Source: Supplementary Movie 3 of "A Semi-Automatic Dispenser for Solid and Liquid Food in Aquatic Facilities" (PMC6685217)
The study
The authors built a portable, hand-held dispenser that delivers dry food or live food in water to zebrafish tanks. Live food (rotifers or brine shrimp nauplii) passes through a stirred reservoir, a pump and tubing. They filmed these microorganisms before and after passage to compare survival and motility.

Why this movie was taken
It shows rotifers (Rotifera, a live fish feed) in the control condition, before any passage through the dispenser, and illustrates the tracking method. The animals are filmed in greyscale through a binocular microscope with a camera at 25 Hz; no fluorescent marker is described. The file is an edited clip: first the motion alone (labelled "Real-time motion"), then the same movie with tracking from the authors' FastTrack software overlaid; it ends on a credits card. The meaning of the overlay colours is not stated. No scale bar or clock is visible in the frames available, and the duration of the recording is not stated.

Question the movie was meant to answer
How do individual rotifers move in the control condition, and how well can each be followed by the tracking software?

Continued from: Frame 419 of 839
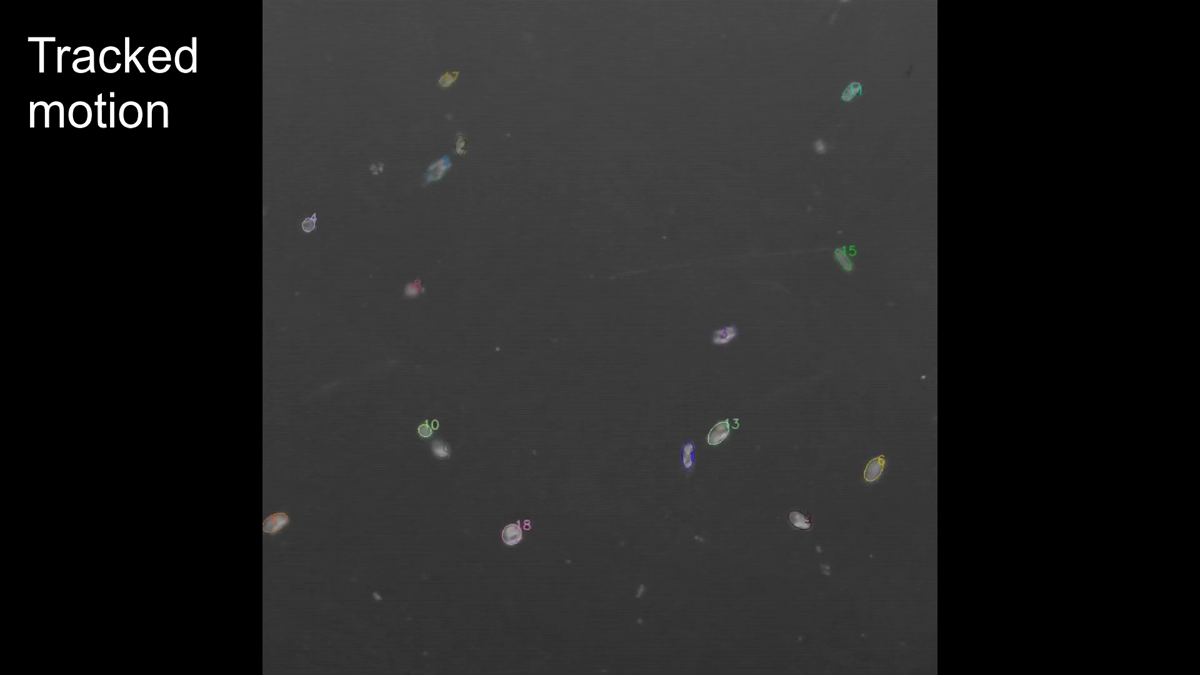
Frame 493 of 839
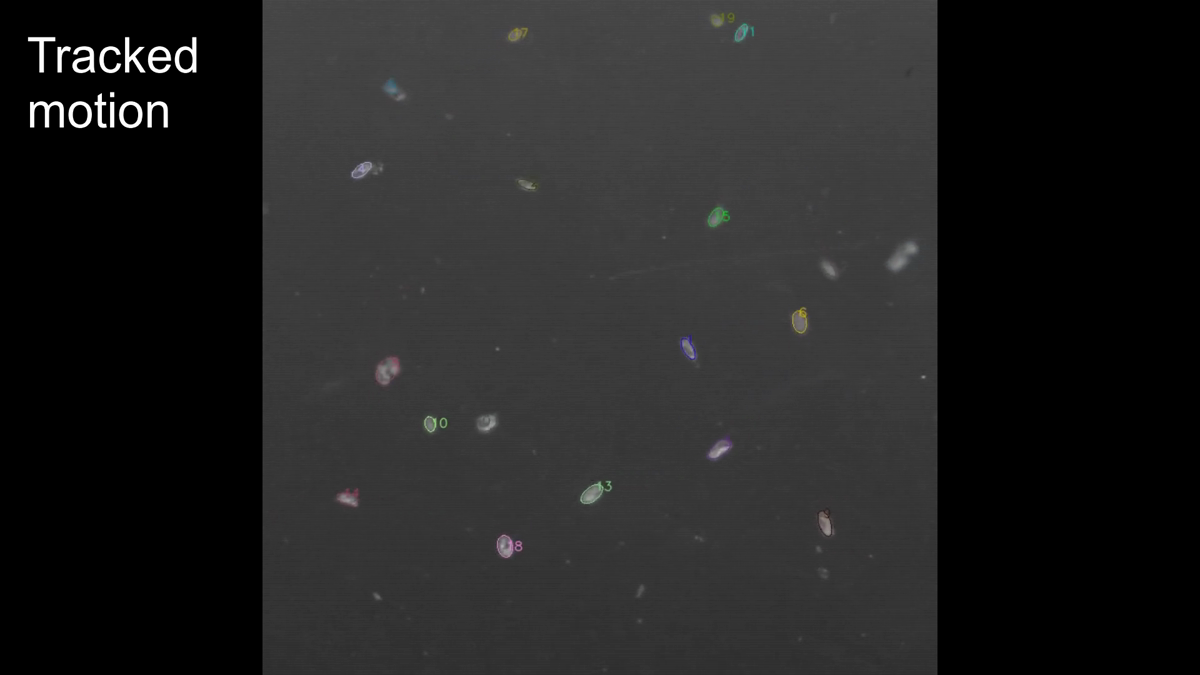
The lower-left pair has come apart. A gap opens first; then the lengthwise partner, rotifer 0, returns, swims across rounded 10 until their outlines merge, and leaves to a couple of body lengths away. Rotifer 10 had risen several body lengths while in contact, yet it stays put once 0 has left. It was therefore probably pushed or towed, and any hold between them was reversible.

The rotifer that seemed to merge with rounded animal 18 emerges on its far side and swims away, so that was a pass. The small ring-shaped animal at left rests for about half the interval, then lengthens and leaves, another reversible pause. A swimmer right of center completes a U-turn, its body axis following its path.

The tracker keeps 13 distinct as it passes rotifer 1, which still trails its foot. The outline of 15 briefly stretches over faintly marked 12 as they cross. At left, two swimmers converge into one outline. A blurred double body is outlined while only part of it shows at the right edge, then loses its outline once wholly in view. Its focus has not visibly changed, so size is the likelier reason: the software can discard shapes above a set area [PMC7904165]. A lost track therefore says nothing about vigor.

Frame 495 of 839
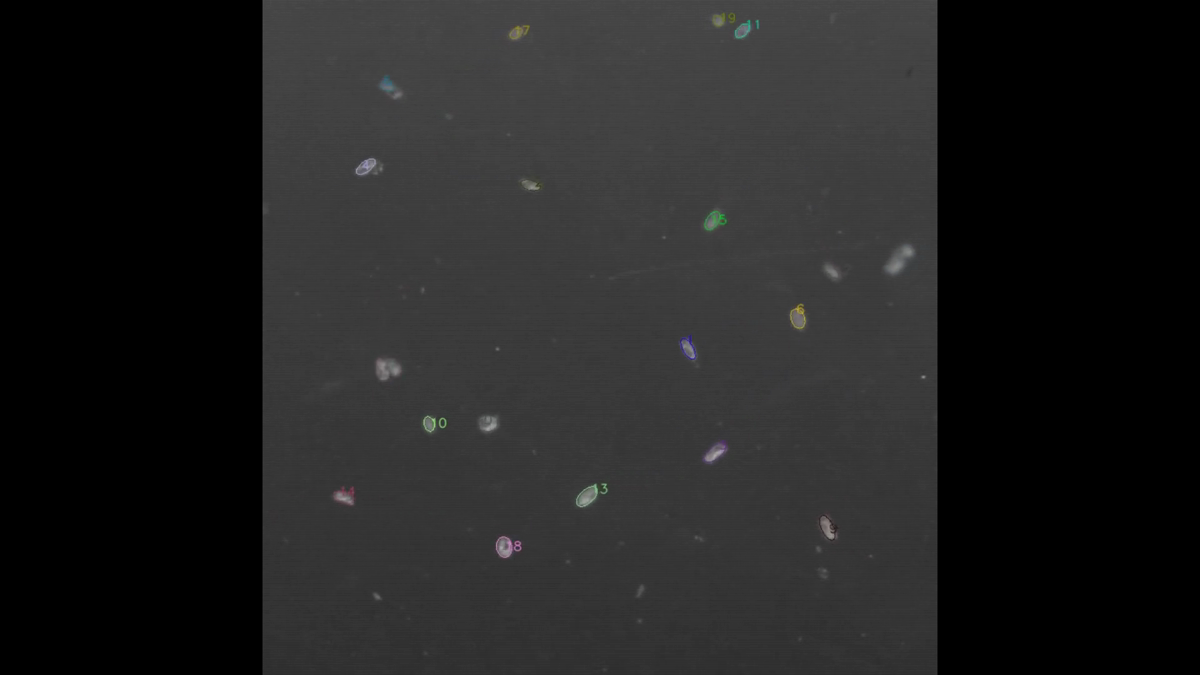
The rotifers hold their courses over this very short step, which samples steady ciliary propulsion and not behavior. The lengthwise swimmers, including 13, 15 and 5, advance a fraction of a body length along their long axes, while rounded 10 and 18 barely shift.

At left, the two animals that had converged stay side by side with a notch between them, but the outline around them has gone. Neither has stopped or left; the software probably rejects the merged shape as too large for one rotifer, since it can filter out overlapping objects by area [PMC7904165]. Whether the two are touching or crossing at different depths is still open.

Rotifer 4 swims closer to the motionless granules at upper left, which do not shift as it nears. That fits debris or remains, perhaps stuck to a surface, with no sign of a response. The blurred double body at right creeps down and left as a unit, so it is moving although untracked.

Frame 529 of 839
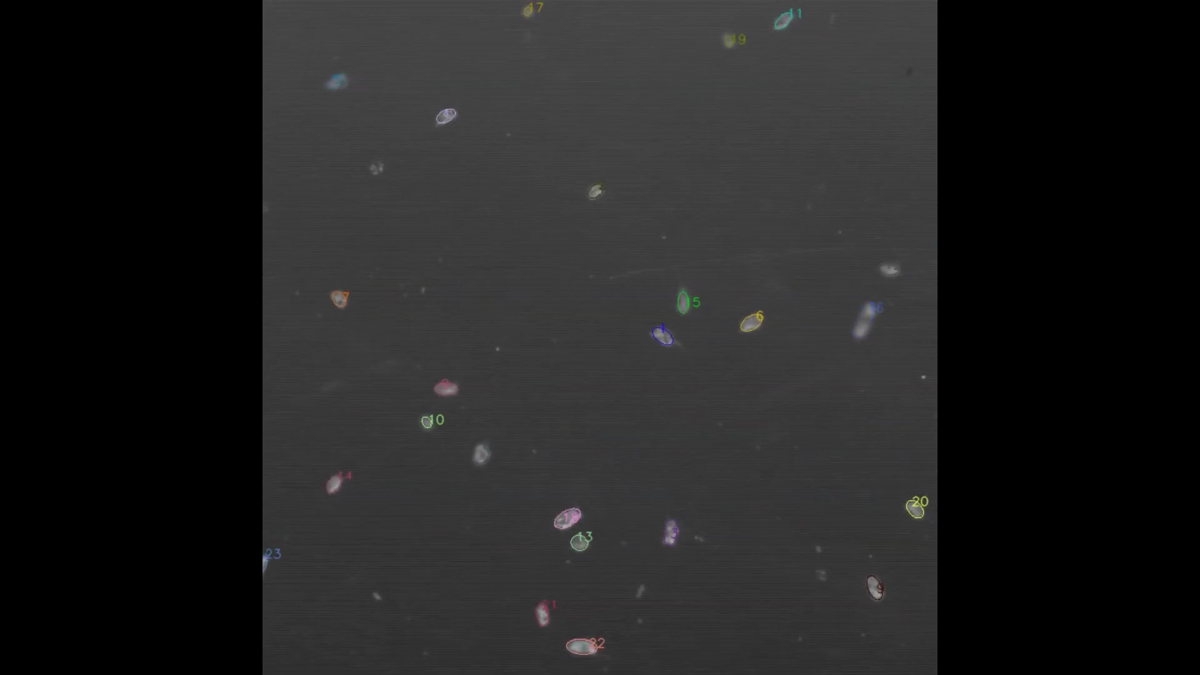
The rotifers again show that close encounters are mostly temporary: the two that had converged at left draw apart and swim off in opposite directions. That makes crossing or brief contact more likely than attachment, and it supports a merged outline, not lost motility, as the reason their tracks had lapsed.

Rotifer 18 rests in rounded form, then lengthens and sets off toward 13. It loses its outline while swimming and regains it beside 13, which has meanwhile rounded. The slow central swimmer trails a thin projection, probably its foot, opposite to its direction of travel, direct support for corona-first swimming. Rotifer 6 slows as it rounds, then lengthens on a new heading, as expected if it tips through depth.

The blurred double body keeps its shape as it moves, and the tracker now outlines it as one animal. It could be two joined rotifers or a female carrying eggs. New swimmers enter from three edges, so the tracked group is an open sample. The granules at upper left stay behind as rotifer 4 swims away.

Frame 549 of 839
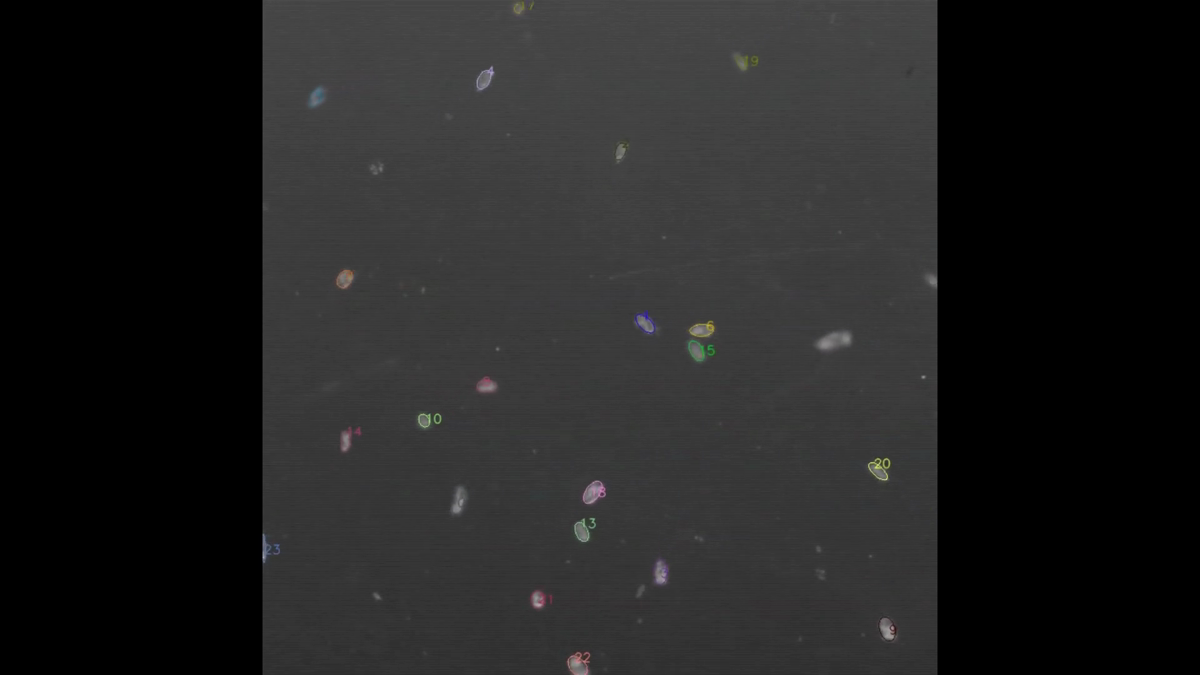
The rotifers keep cruising corona-first, and the longer interval gives a firmer speed. Rotifers 6 and 15 each cover about one and a half body lengths, roughly two per second if the 25 Hz timing holds, a little below my earlier estimate. Their courses converge until they lie side by side, but neither visibly stops or swerves. Both lose their outlines for an instant as their bodies meet, then regain the same numbers. Whether they touch is unclear.

The blurred double body turns with its heading, swinging toward horizontal as it moves left, with the same end leading and the rounder lobe trailing. One corona pulling a trailing load fits this better than two coronas pulling separately, so I lean toward a female carrying an egg, though two joined animals remain possible. It has lost its outline again while still moving.

Rotifer 13 lengthens and starts slowly upward behind 18, while 21 rounds as it slows. Below 10, faintly marked rotifer 0 lengthens and swims off, a second former partner that proves to be a vigorous swimmer. Rotifer 11 has left at the top.

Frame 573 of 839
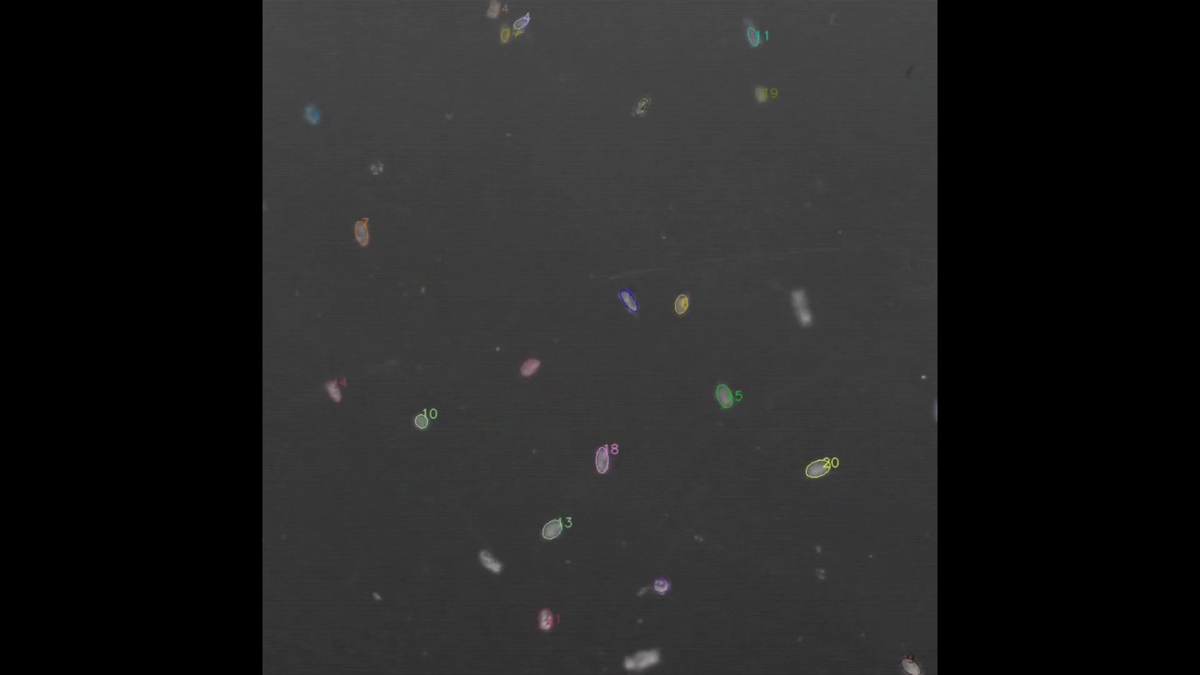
The rotifers are mostly steering, and close neighbours are parting. Rotifers 6 and 15 separate at once: 15 swims off about two body lengths, while 6 rounds and turns away upward, so that encounter was a pass. Rotifer 13 does not follow 18; it swings left and then downward as 18 continues up. Rotifer 20 arcs leftward with its body axis following its path.

The blurred double body turns through roughly a right angle, with the same end leading and the rounder lobe trailing. This again favours one corona towing a passive load, perhaps an egg, although attached animals remain possible. Its outline returns briefly and is lost again.

Rotifer 22 swims back up from the bottom edge, outlined while the edge cuts it short and unmarked once its long, lobed body is wholly in view, which supports rejection of large silhouettes by the software. The long swimmer below 10 keeps its faint 0, so it is still followed. Number 11 reappears at the top edge, several body lengths from where its bearer left. Covering that distance in the time would need nearly twice the top speed of any rotifer here, so it is probably a newcomer given an old number. Rotifer 10 stays round and nearly still.

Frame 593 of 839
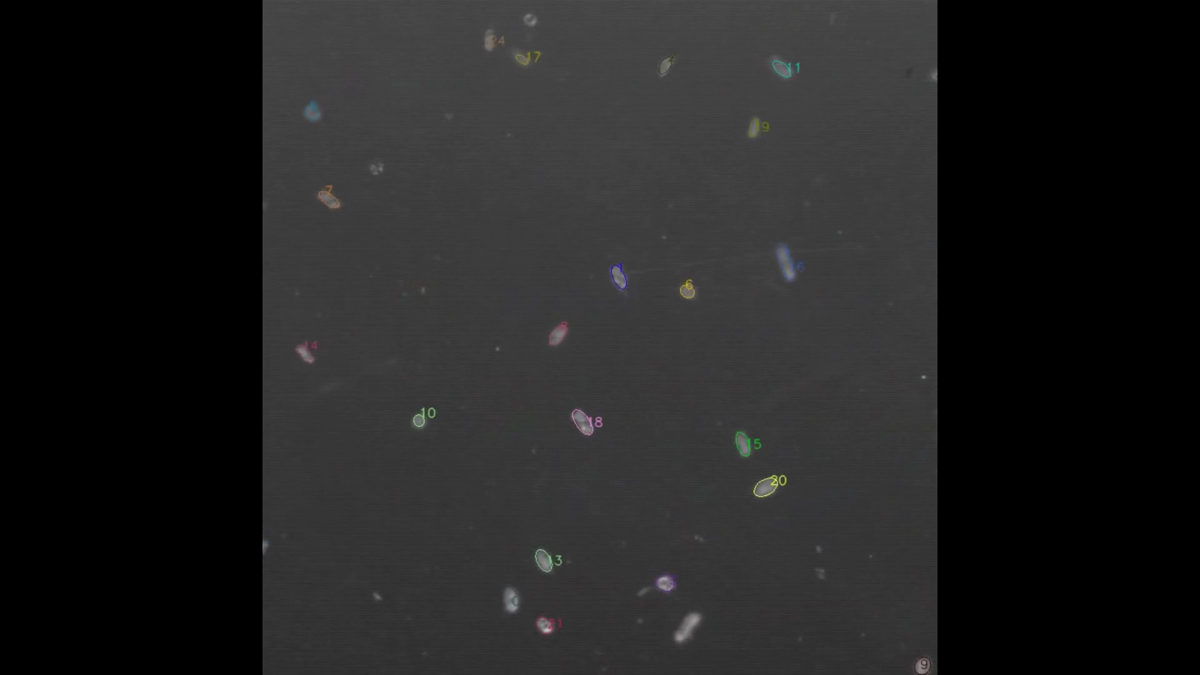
The rotifers keep trading travel for turning, and number 6 shows the change most clearly: it edges upward while oval, then advances less and less as its outline rounds, until it nearly stops. That fits tipping end-on, though retracting the head and foot would look similar. Meanwhile 15 and 20 each cover about one and a half body lengths in steady, lengthwise swimming, near two per second if the 25 Hz timing holds. Their courses converge, but they have not met. Rotifers 18 and 13 swing their body axes as they swim, so they steer gradually while the corona keeps driving.

The blurred long body travels upward along its axis and regains an outline as 16. The similarly long, lobed body near the bottom turns up and right as one unit but stays untracked. Both may lie near the area limit above which the software discards a shape [PMC7904165], so that small changes in profile switch the outline on or off. Their coherent travel fits females carrying eggs, though attached animals remain possible. Rotifer 10 remains round and nearly still.

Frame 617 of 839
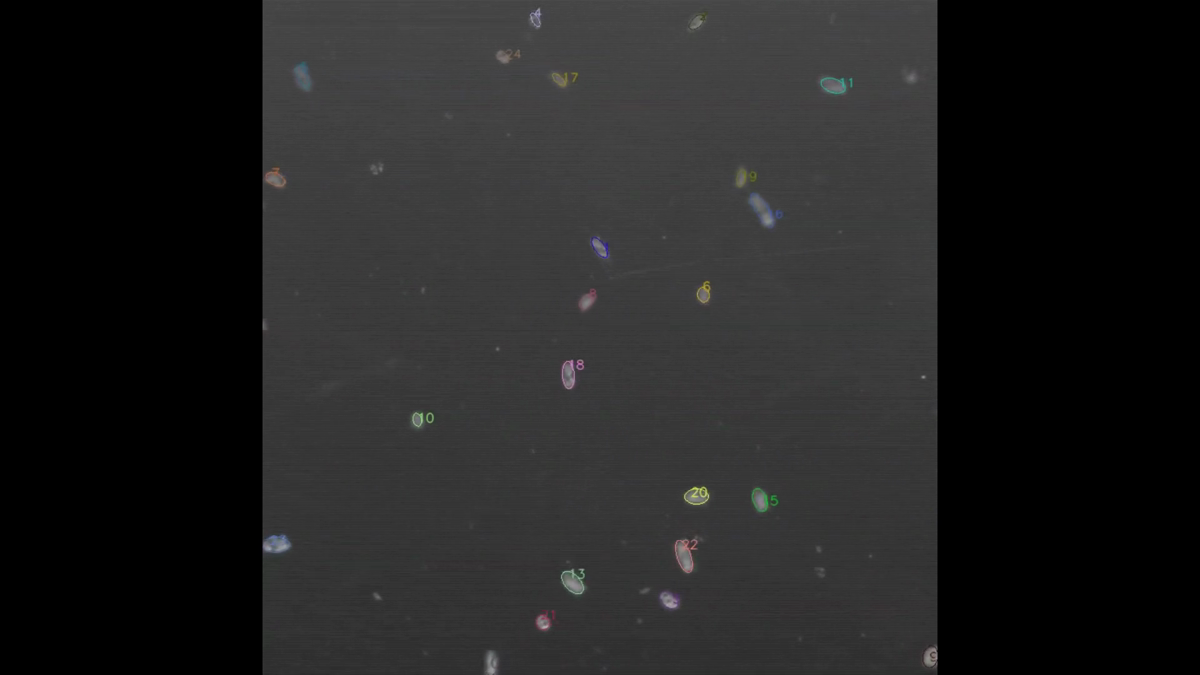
The rotifers keep cruising and steering independently, and another crossing leaves no bond. Rotifers 15 and 20 draw almost together, then 20 continues left while 15 continues downward behind it. Neither visibly stops or swerves, and both keep their numbers. Each covers about two body lengths, near two per second if 25 Hz holds.

Rotifer 6 stays nearly in place, but its profile changes from round to a slight sideways oval, then to an upright one. This suggests it is reorienting, with its corona probably still beating, although small contractions could contribute. At upper left, a rounded animal lengthens and swims upward, another reversible pause. Rotifer 10 barely shifts.

The long, lobed animal near the bottom advances nearly two body lengths while its axis swings from up-right to up-left, and it regains an outline as 22. Its tracking gap covered vigorous swimming. Rotifer 14 leaves at left as another enters lower on that edge, so the sample keeps turning over.

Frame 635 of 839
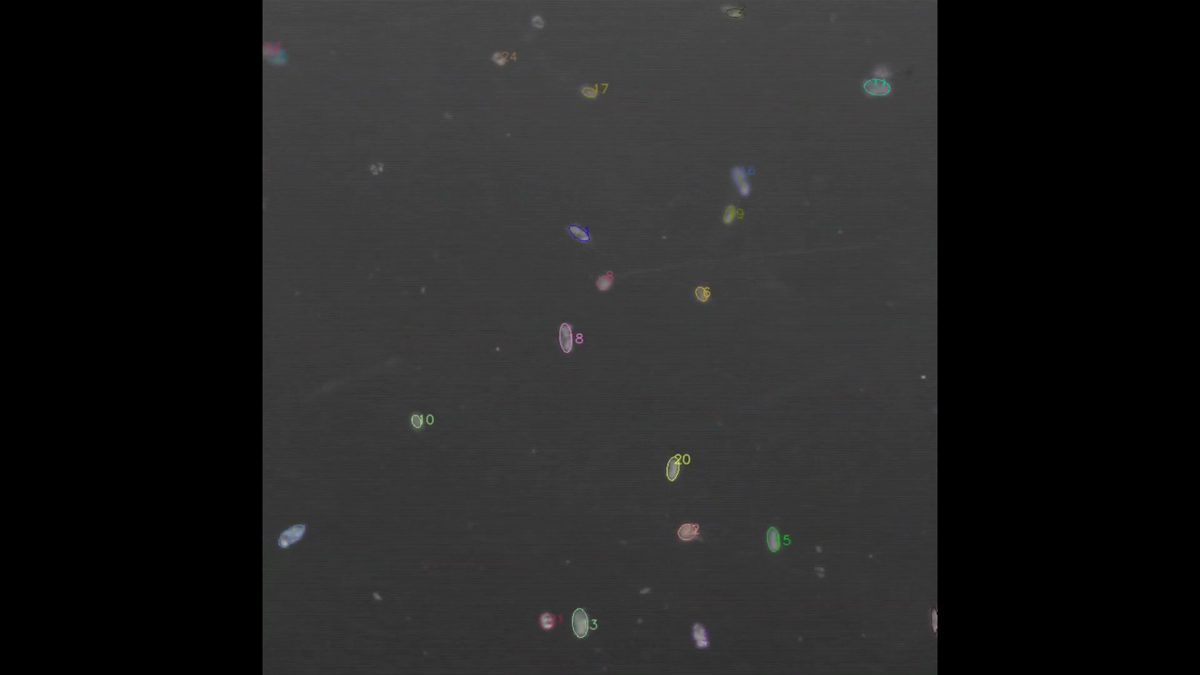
The rotifers are turning without losing way, and number 20 shows it best: its body axis swings through roughly a right angle, from leftward to upward, within about a body length of travel. Its corona probably kept driving while uneven thrust or bending steered it. Meanwhile 15 and 18 hold nearly straight courses along their long axes, at about two and one and a half body lengths per second respectively if 25 Hz holds.

Number 22 slows as its long profile shortens to a compact oval. This fits tipping through depth, but retracting the head and foot would look similar. With no separate lobe now visible, an egg load is less certain than I suggested.

The long body 16 passes a smaller neighbor, 19, swimming the opposite way. Both lose their outlines while merged, then regain the same numbers on the expected sides, so identity survived this crossing. At upper right, 11 and a blurred animal whose mark is barely visible converge until they nearly overlap, and contact is unresolved. Rotifers 6 and 10 stay nearly in place.

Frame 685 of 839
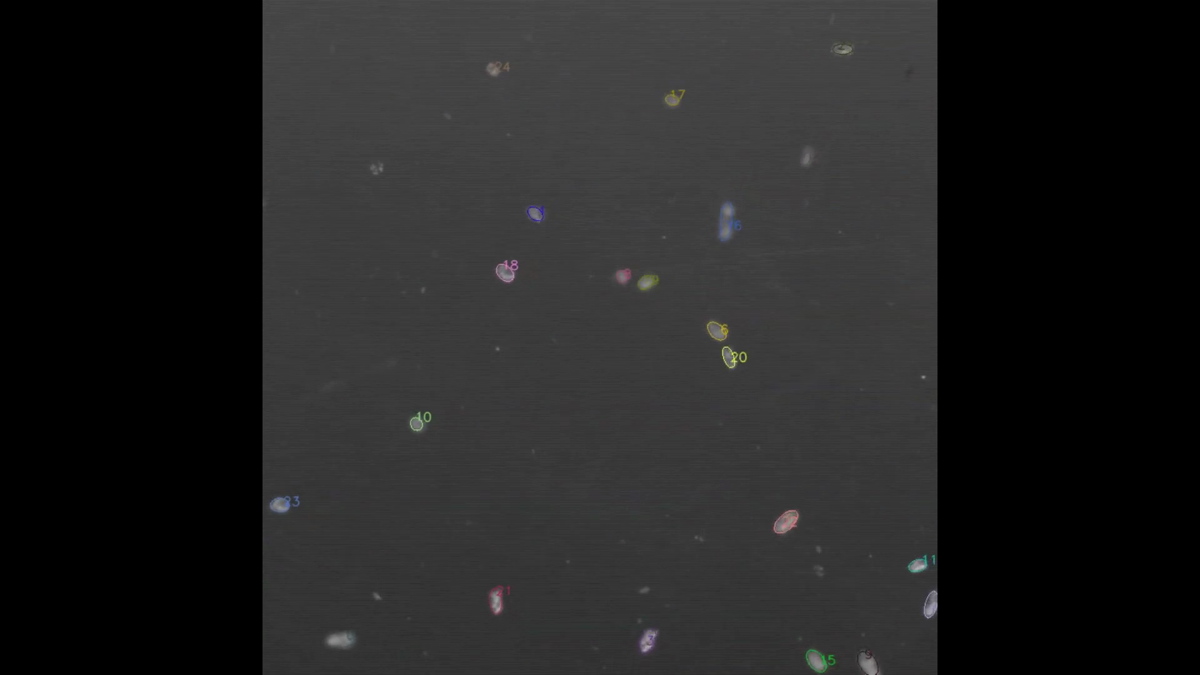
The rotifers are steering in three dimensions. Animal 16 shows it best: its long body slows and shortens to a compact profile, then lengthens again heading downward, reversing its course with little sideways travel. That fits a loop through depth, although retracting its head and foot could contribute. Two lobes are now clear, with the rounder one trailing, so a female towing an egg again looks plausible. Number 22 also lengthens and swims off to the right, so its compact pause was brief; it loses its outline while long, then regains it.

The blurred animal that neared 11 separates and swims down and left, so that was a pass. Rotifer 11 exits at the right, and its number soon reappears on a swimmer entering far lower on that edge. No rotifer here swims fast enough to link them, so the software has reassigned the identity.

Rotifer 20 keeps swimming upward while 6 edges down and lengthens, bringing them nearly together; contact is unresolved. Rotifer 10 barely shifts.

